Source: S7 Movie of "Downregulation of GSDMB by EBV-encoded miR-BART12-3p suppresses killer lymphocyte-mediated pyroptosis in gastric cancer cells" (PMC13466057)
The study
The authors co-culture EBV-negative and EBV-positive human gastric cancer cell lines with killer lymphocytes, film the encounters, and test what the pore-forming protein gasdermin B (GSDMB) and a viral microRNA do in how the cancer cells respond.

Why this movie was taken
It is the empty-vector control for a movie of cells overexpressing GSDMB isoform 3. SNU719, a naturally EBV-positive gastric cancer line, was pre-stained with calcein AM (green; a dye held inside cells with intact membranes). The NK-92MI cells (human natural killer line) are not stained and appear grey in the transmitted-light image; they were added at four per cancer cell. Labels in the first frame mark one "SNU719-NC" cell and one "NK" cell. "NC" is taken to mean the empty-vector control; the paper also has an inhibitor control in this line, so the label alone does not settle it. Single panel. Methods give one image every 5 min; the printed clock runs from 0 to about 2 h 20 min. Scale bar 25 µm.

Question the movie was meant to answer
What happens to the shape and green signal of control SNU719 cells during co-culture with NK cells, and when?

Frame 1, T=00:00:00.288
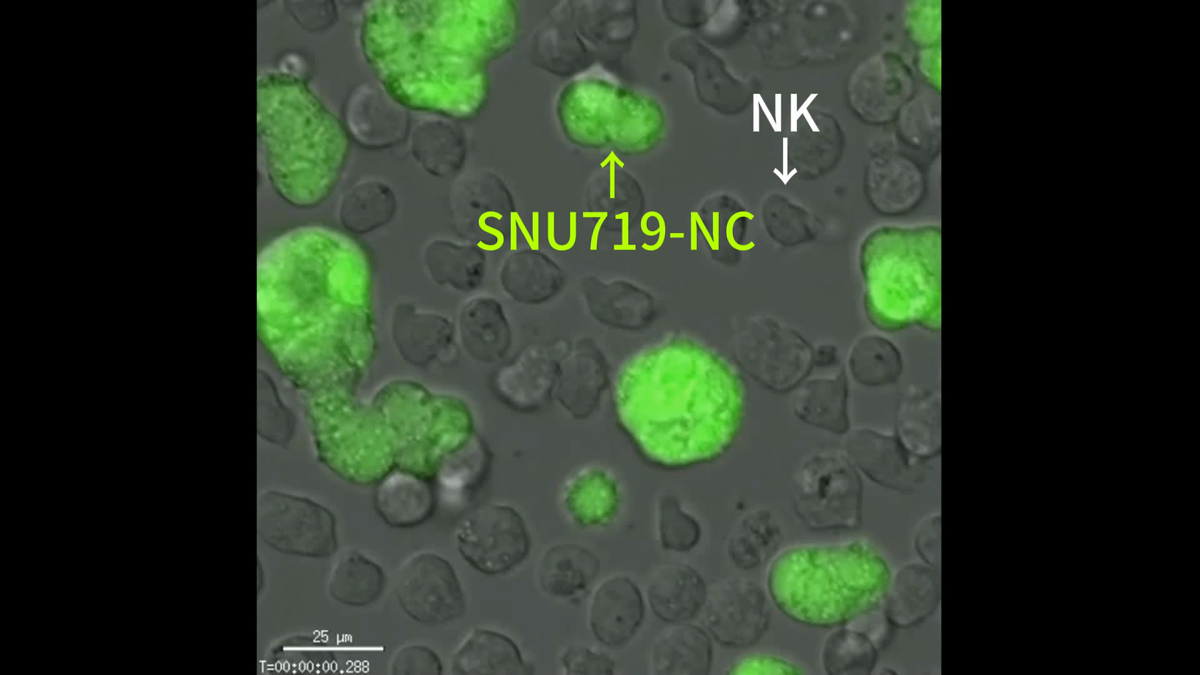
Two populations share this dish: EBV-positive SNU719 gastric cancer cells, loaded with calcein, and unstained NK-92MI killer cells. A killer that recognises a target normally forms a tight synapse and releases perforin and granzymes into it. Granzymes can drive apoptosis, with shrinkage and blebbing. In other cancer cells, granzyme A can also cleave GSDMB, freeing a fragment that, in pore-forming isoforms such as isoform 3, perforates membranes, so the cell swells and lyses. These control cells, presumably carrying empty vector, show how targets fare without added GSDMB. Calcein reports whether their membranes hold; its loss would reveal leakage, but could not alone separate gasdermin pores from perforin damage or late apoptotic rupture.

At the start, the SNU719 cells are intact: singles and cohesive clusters retain calcein within smooth or finely rough borders, with no large ballooning blebs. Their uneven brightness probably reflects dye loading and cell thickness. The smallest calcein-positive body may be a small cell or a fragment. NK cells already surround them, some elongated or tapered like the labelled one, suggesting motility. A few abut targets, notably at the lower-left cluster, but contact alone does not show that a synapse has formed or granules have been released.

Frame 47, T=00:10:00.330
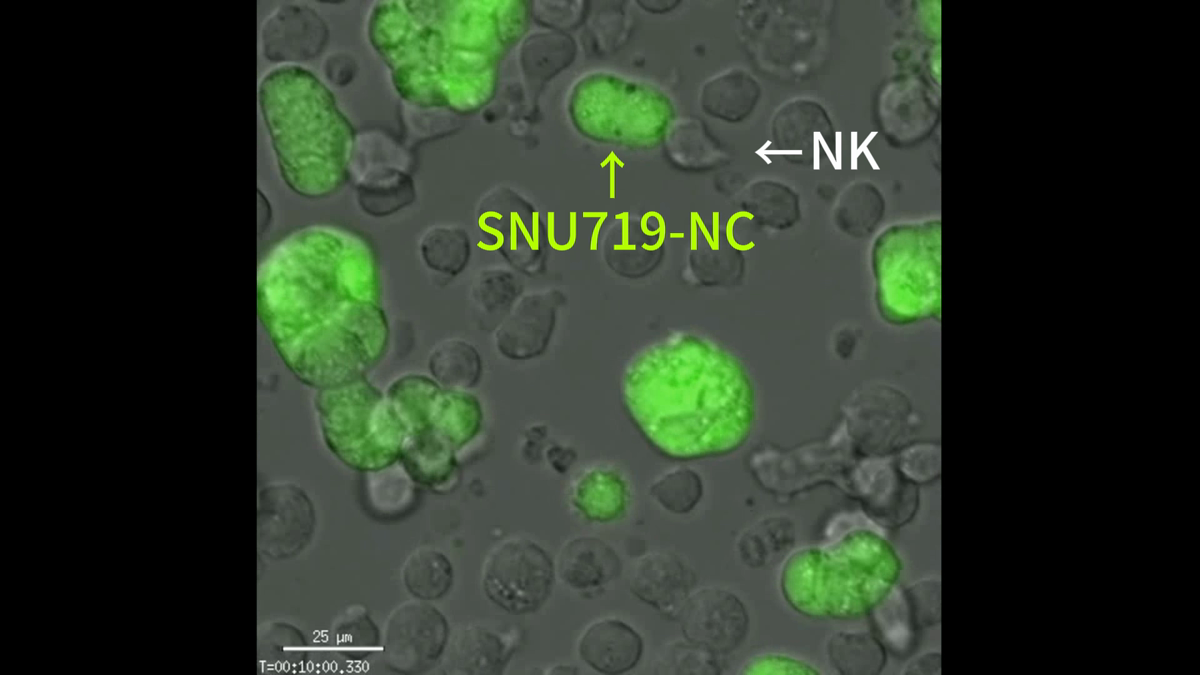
The killers are now finding targets, and nearly all the cancer cells still hold their dye. Going by the arrow, the labelled NK cell crossed roughly 24 µm in the first five minutes, then met one end of the labelled SNU719 cell by ten. It presses a broad face against the target and trails a tapered rear, the polarity of a crawling lymphocyte, which probably reflects actin pushing at the front and myosin contraction behind. This could be the start of a synapse, but firm adhesion and granule release remain unproven.

The labelled target has lost its waist to become a smooth oval. That change was present at five minutes, before this killer arrived, so this contact did not cause it; an unstained cell lying on the other lobe at the start, and gone by five minutes, might have.

Other NK cells now abut the upper-left target and the lower-right one, which has become indented and more lobed, perhaps through pressure or cortical contraction.

The exception is the smallest, lowest lobe of the lower-left cluster, where NK cells sit. Between five and ten minutes it loses nearly 40% of its calcein signal and turns dark-rimmed and granular, while its neighbours stay bright. That may be an early perforin leak, though a killer wedged under it or a shift out of focus could also dim it. No target balloons.

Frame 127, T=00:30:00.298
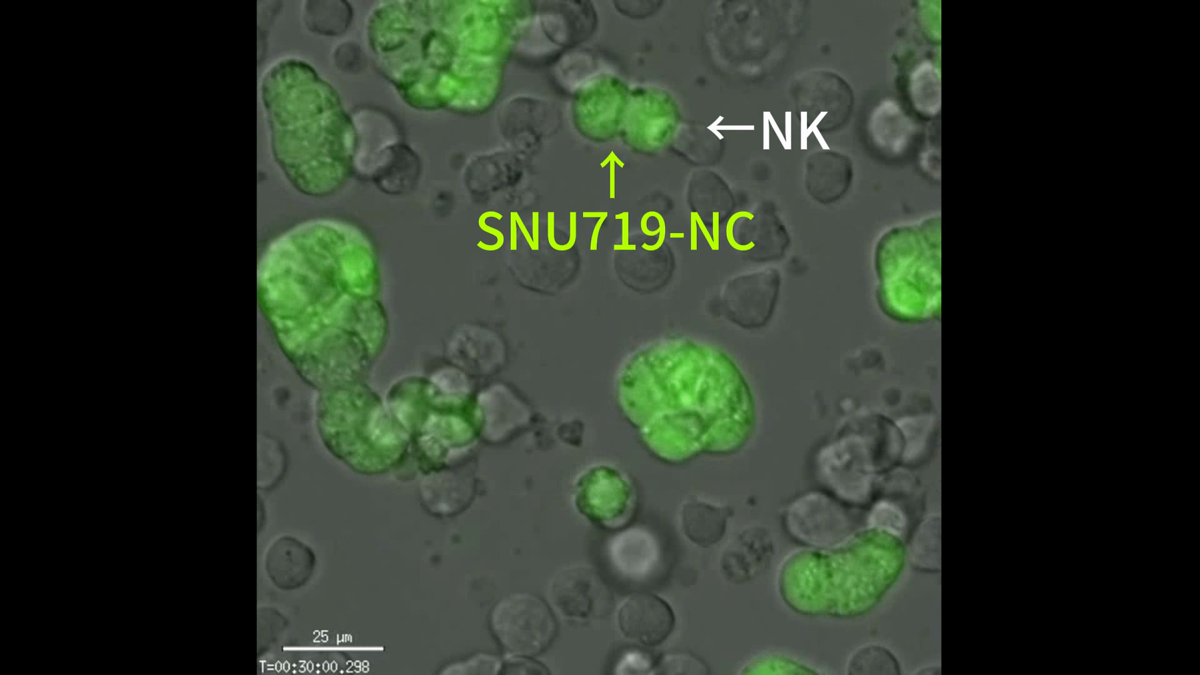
The labelled NK cell has gone from searching to sustained engagement: at every time point from 10 to 30 minutes, the cell marked by the arrow stays on the same end of its target. Such persistence fits a firm, integrin-based conjugate and perhaps a synapse, though granule release cannot be seen. A second killer now touches the target's opposite lobe.

The target's waist returned by 15 minutes and then deepened, so the earlier oval was temporary. It may be two adherent cells or one cell contracting or dividing, and its lobes show no ballooning. Its calcein is somewhat dimmer, but so is the large central target with no obvious NK contact, so bleaching or slow dye export is likelier than pores. That central mass has meanwhile resolved from a near-round ball into several lobes, so it is a cluster changing shape without killers.

Killers also gather at the lower-left and lower-right targets. The small dimmed lobe in the lower-left cluster becomes a frayed, speckled patch by 20 minutes, yet it keeps about half the signal of its neighbour, so any leak was partial. One side of the upper cluster has also dimmed to about 60% of the other and developed a hollow, which could be leakage or cells shifting in focus. There is still no clear lysis after 20 minutes of contact on the labelled target.

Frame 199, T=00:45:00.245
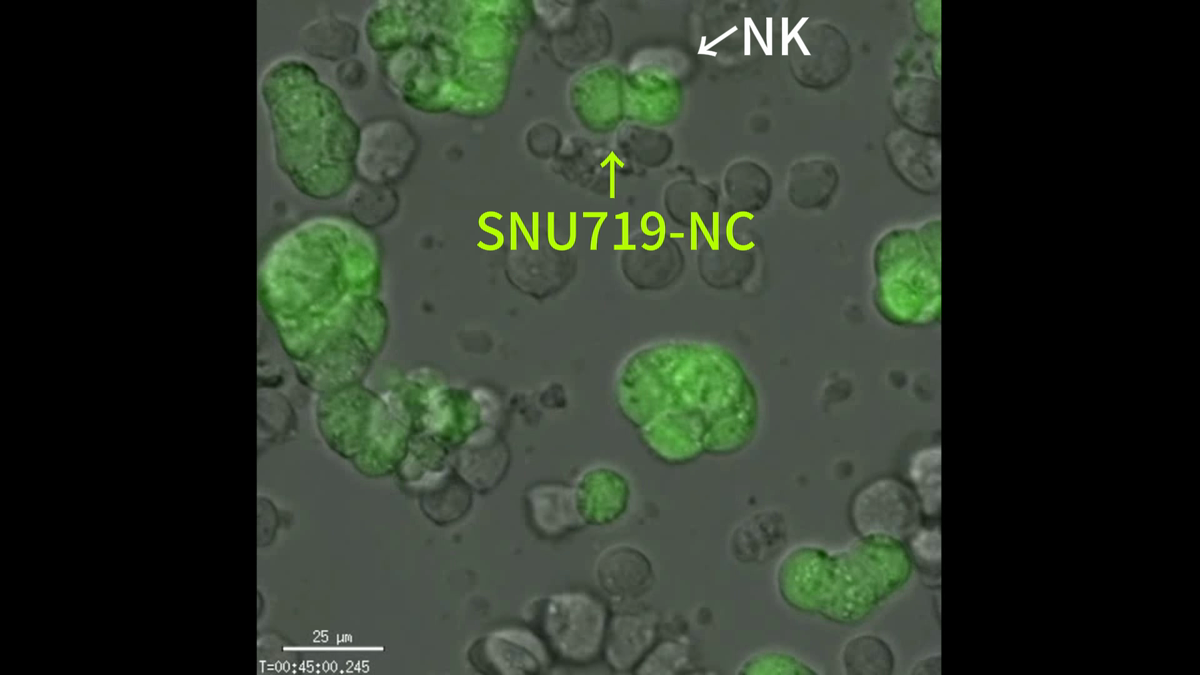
The labelled killer keeps hold of its target but not in one place. It stretches along the same end at 35 minutes, tucks close against it by 40, and by 45 sits over the adjacent side of that lobe. If the arrow follows one cell, it is crawling over the target, which weakens my suggestion of a fixed synapse; a mobile contact could still deliver granules. The target's two lobes have pressed together along a straight boundary, as two adherent or recently divided cells would. Both hold calcein without ballooning, after about 35 minutes of contact.

An unstained, beaded body, seen near the labelled target from about 35 minutes, lies just beneath it by 45. Having no calcein, it is probably a dying NK cell or clumped debris rather than a cancer cell.

The small lone target has had an NK cell against its side since about 35 minutes, and it stays filled.

Injury looks clearest in the NK-crowded lower-left cluster. Beside the lobe that dimmed earlier, a second target's sharp lobes become patchy and frayed between 40 and 45 minutes, with faint calcein haze beyond its edge. That may be blebbing or early rupture, though overlying killers or defocus could mimic it. The large central target, with no NK contact, keeps its shape while dimming slowly.

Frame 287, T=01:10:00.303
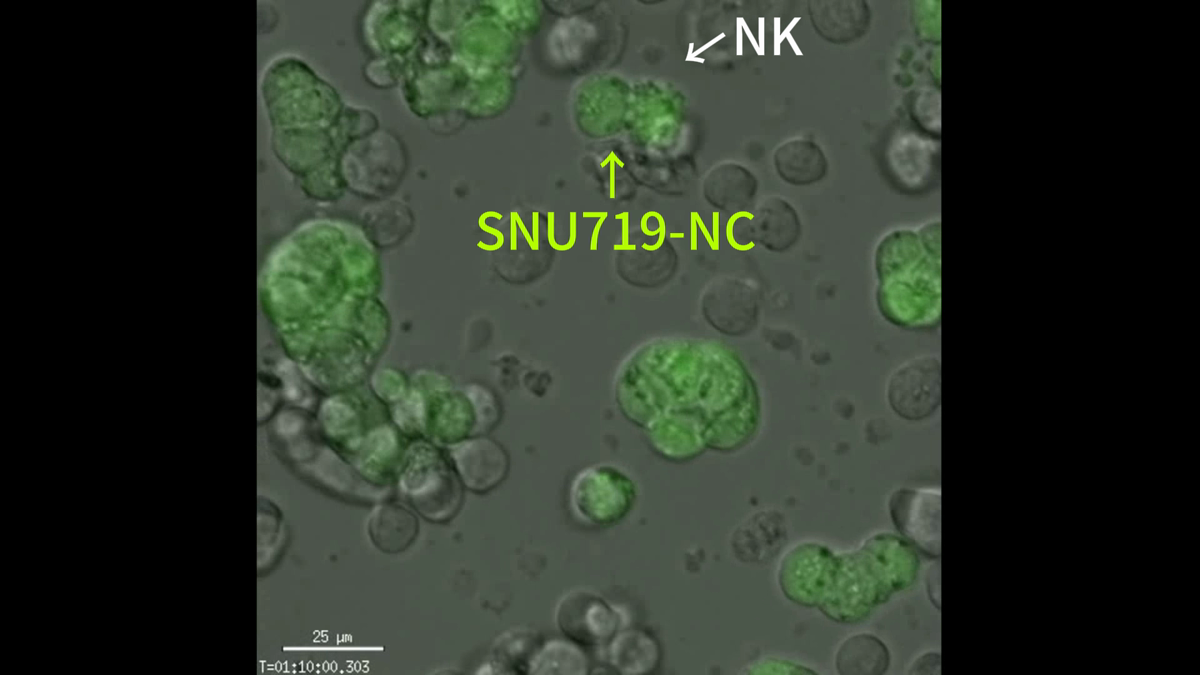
The killers' contacts are now being followed by dismantling of some targets, without abrupt lysis. In the lower-left cluster, the frayed target resolves by 50 minutes into several rounded, calcein-holding bodies that persist to 70 minutes. Sealed blebs or fragments fit granzyme- and caspase-driven apoptosis better than the early rupture I considered, though some dye may have leaked.

The labelled target's NK-contacted lobe stays fairly smooth until about 60 minutes, then turns knobbly by 65-70; the other lobe changes little. The killer now appears on that lobe's lower flank, which again argues for a mobile contact. Such local blebbing suggests a lethal hit, yet the lobe still holds calcein. The upper-left target also narrows and buds beside an NK cell, and part of the upper cluster breaks into rounded bodies.

Pale round bodies over the neighbouring lower-left target could be NK cells lying on it or inside it. The small lone target stays filled beneath its killer, and the untouched central target keeps its shape, so the damage is not field-wide.

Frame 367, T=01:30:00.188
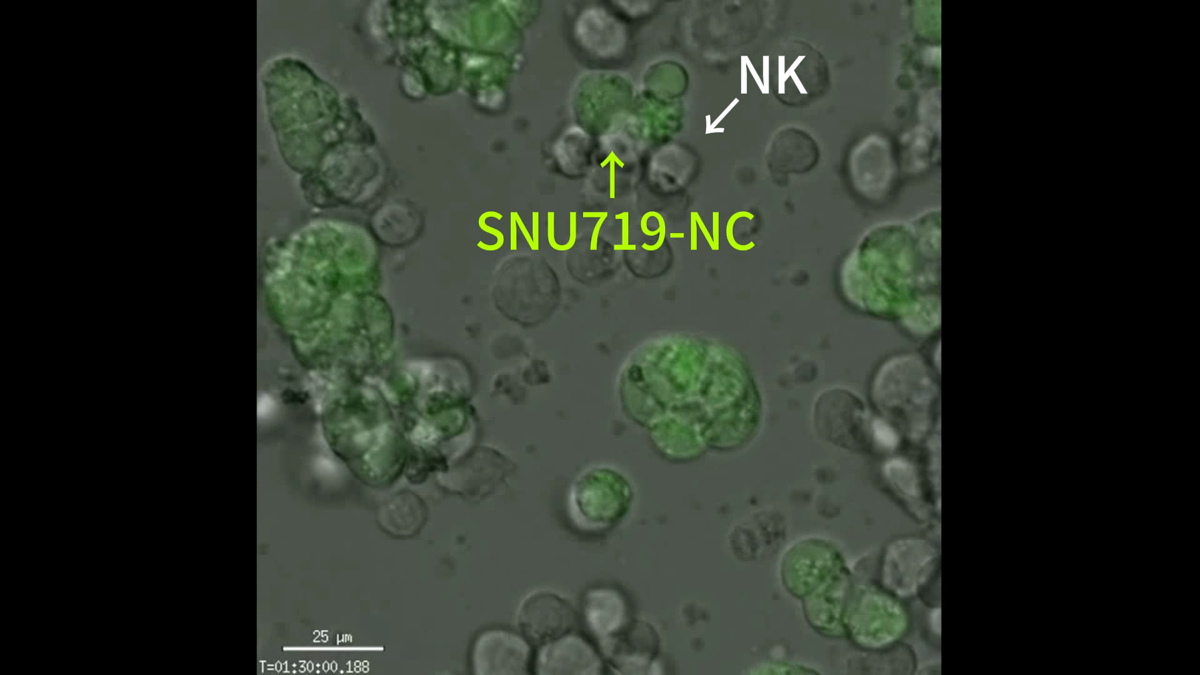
The killed half of the labelled target now looks apoptotic rather than lysed. By 1 h 15 min its NK-contacted lobe has pushed out a smooth, calcein-filled sphere on the side away from the marked killer. A second bulge shows beside it at 1 h 25 min, and one sphere about 11 µm wide remains at 1 h 30 min, while the parent lobe shrinks and turns coarsely granular. Pressure probably drove cytoplasm out where membrane detached from the cortex. A balloon this large can also precede gasdermin lysis, but retained dye and a shrinking parent favour sealed apoptotic blebbing. The partner lobe stays smooth, although NK cells now join the unstained beaded body beneath the pair.

The attack also spreads. The lower end of the upper-left target, beside its killer, breaks into dark beads while the upper end stays smooth. At the lower-right target an NK cell presses on the end lobe from 1 h 20 min, and the lobe rounds up and swings round its neighbours. A cluster at the edge opposite the left-hand one, quiet until then, is shifted and reshaped as killers reach it. The upper cluster fragments further, and fragments in the lower-left cluster become patchier and fainter, perhaps late leakage, though killers and defocus obscure them.

The small lone target stays filled while its killer moves around it, so prolonged contact is not enough to kill. The untouched central target keeps its shape.

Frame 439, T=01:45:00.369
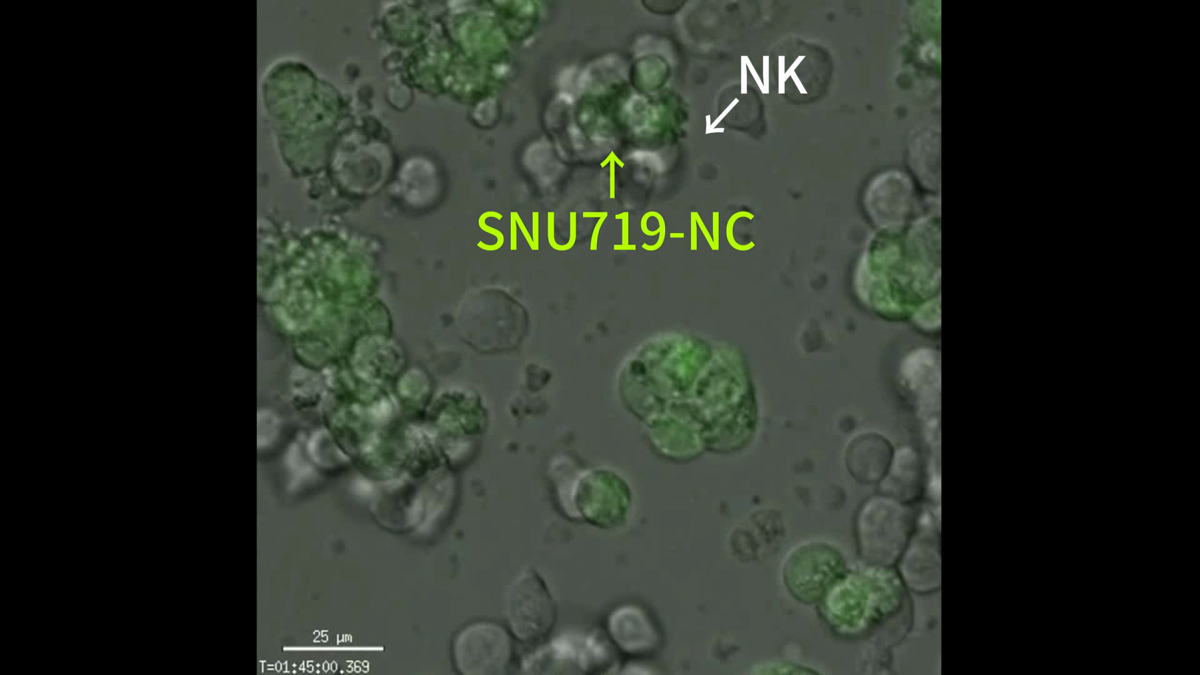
Killing now reaches cells that had held out, and each cell seems to fail on its own schedule. The labelled target's partner lobe, smooth at 1 h 30 min, is indented by 1 h 35 min and shrunken and angular by 1 h 40 min, while several NK cells wrap around the pair. It looks dark in transmitted light but still holds calcein, so it has collapsed without draining. Its late, rapid collapse probably means it took its own lethal hit; the labelled killer can no longer be identified in that crowd. The earlier lobe's sphere persists with its calcein.

In the lower-right target, two lobes turn knobbly between 1 h 35 and 1 h 40 min beside NK cells, yet their neighbour stays smooth. Small blebs also stud the top of the left-hand cluster, and the upper cluster roughens from one side to the other.

The fragmented lower-left target is now a compact, beaded, calcein-holding body, so its earlier fading was more likely obscuration than leakage. Contraction with retained dye again fits apoptosis. The small lone target and the untouched central target still survive.

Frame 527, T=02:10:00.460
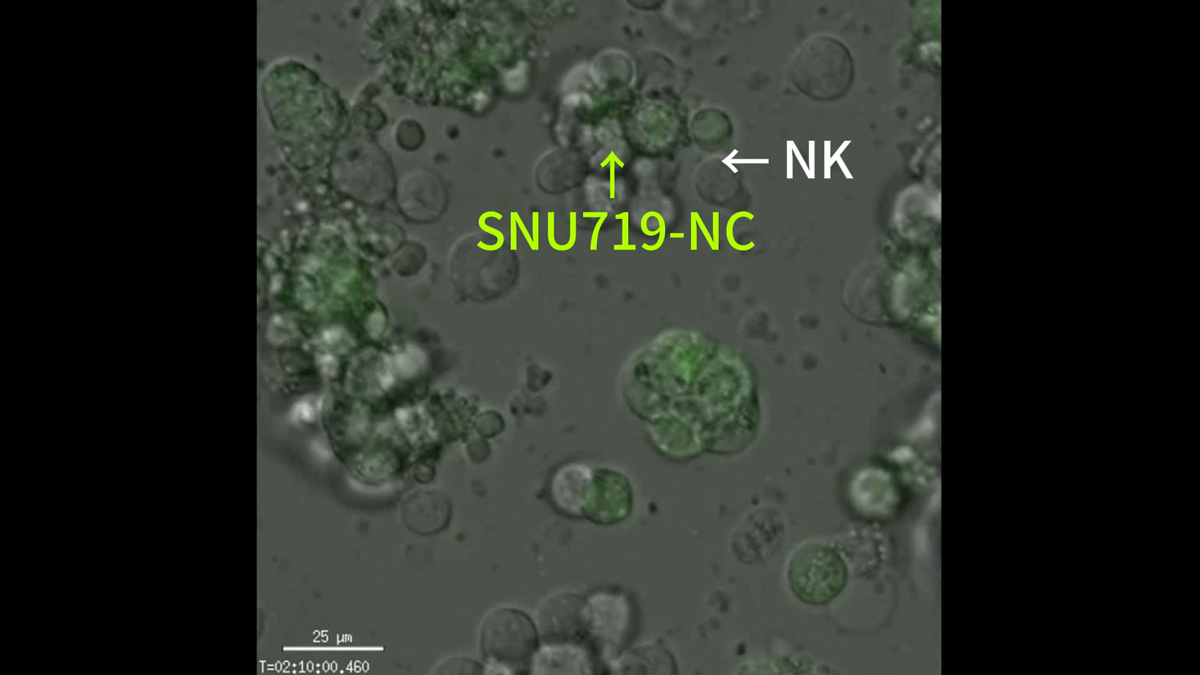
Several dying targets now move from sealed apoptosis toward membrane failure, and pale balloons appear. In the edge cluster, a smooth bag about 17 µm wide with little calcein bulges out at 1 h 55 min, folds by 2 h 05 min and is round again at 2 h 10 min. In the lower-right target, the knobbly lobes contract by 1 h 55 min, and by 2 h a calcein-holding body separates and appears to drift off among NK cells. From the granular remnant left behind, a thin-walled sphere with no detectable calcein swells from about 15 µm at 2 h 05 min to 18 µm at 2 h 10 min. Empty, expanding membrane fits water entering through a leaky surface, as in lysis. Secondary necrosis, perforin or gasdermin pores could cause it, and a dying NK cell as the source is not excluded. The smooth neighbour stays round and filled.

The beaded target beside the lower-left cluster keeps calcein at 1 h 55 min, then loses more than half of it in about 15 minutes, leaving a faint granular remnant. The upper cluster likewise becomes dim fragments. The central target dims only about a quarter meanwhile, so bleaching alone cannot explain this.

The labelled target's sphere survives, now separate from the granular parent lobe; the partner is largely hidden by killers. A round NK cell, marked by the arrow from 2 h, lies free of the target; it may be the original killer. The small lone target still holds calcein.

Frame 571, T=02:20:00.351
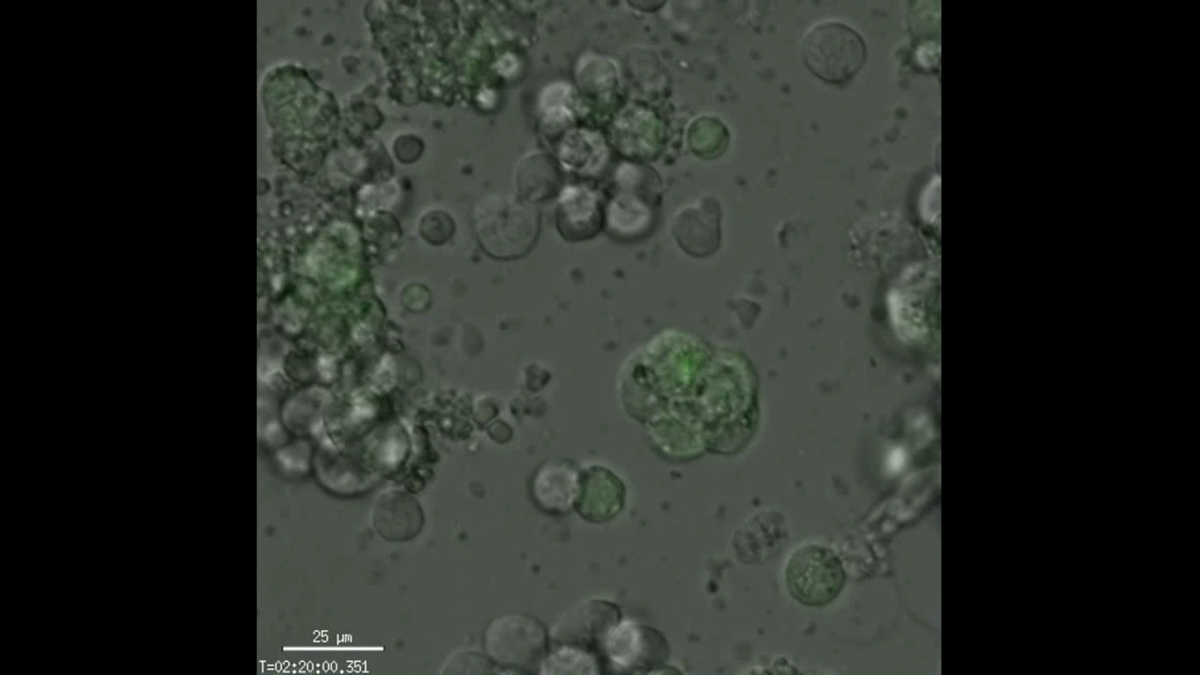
The labelled target now shows probable membrane failure after an hour of sealed blebbing. Its granular parent lobe, fading slowly since about 1 h 55 min, thins to patches of calcein by 2 h 15 min, a further drop of about a quarter relative to its own sphere, with dark beads shed around it. The crushed partner dims in step. The sphere, lying across a small gap, stays evenly filled. It has therefore probably pinched off and resealed, since an open connection should have drained it too. This delay after blebbing fits secondary necrosis, although late perforin or endogenous gasdermin pores remain possible.

Beside the lower-right remnant the calcein-free balloon goes on expanding, to about 20 µm, and its outline grows fainter, as a leaking, thinning membrane would. In the edge cluster the balloon is no longer seen, and a pale granular ghost spreads there.

What remained of the upper-left target becomes coarsely granular too, and the left cluster is now mostly beads and patchy dye. A small calcein-holding sphere appears beside it, probably a shed bleb.

The untouched central target, the rounded lower-right cell and the small lone target, still paired with an NK cell, keep their outlines and dye, though dimmer. Killing of these control cells thus remains staggered and incomplete, with marked dye loss mostly after two hours.

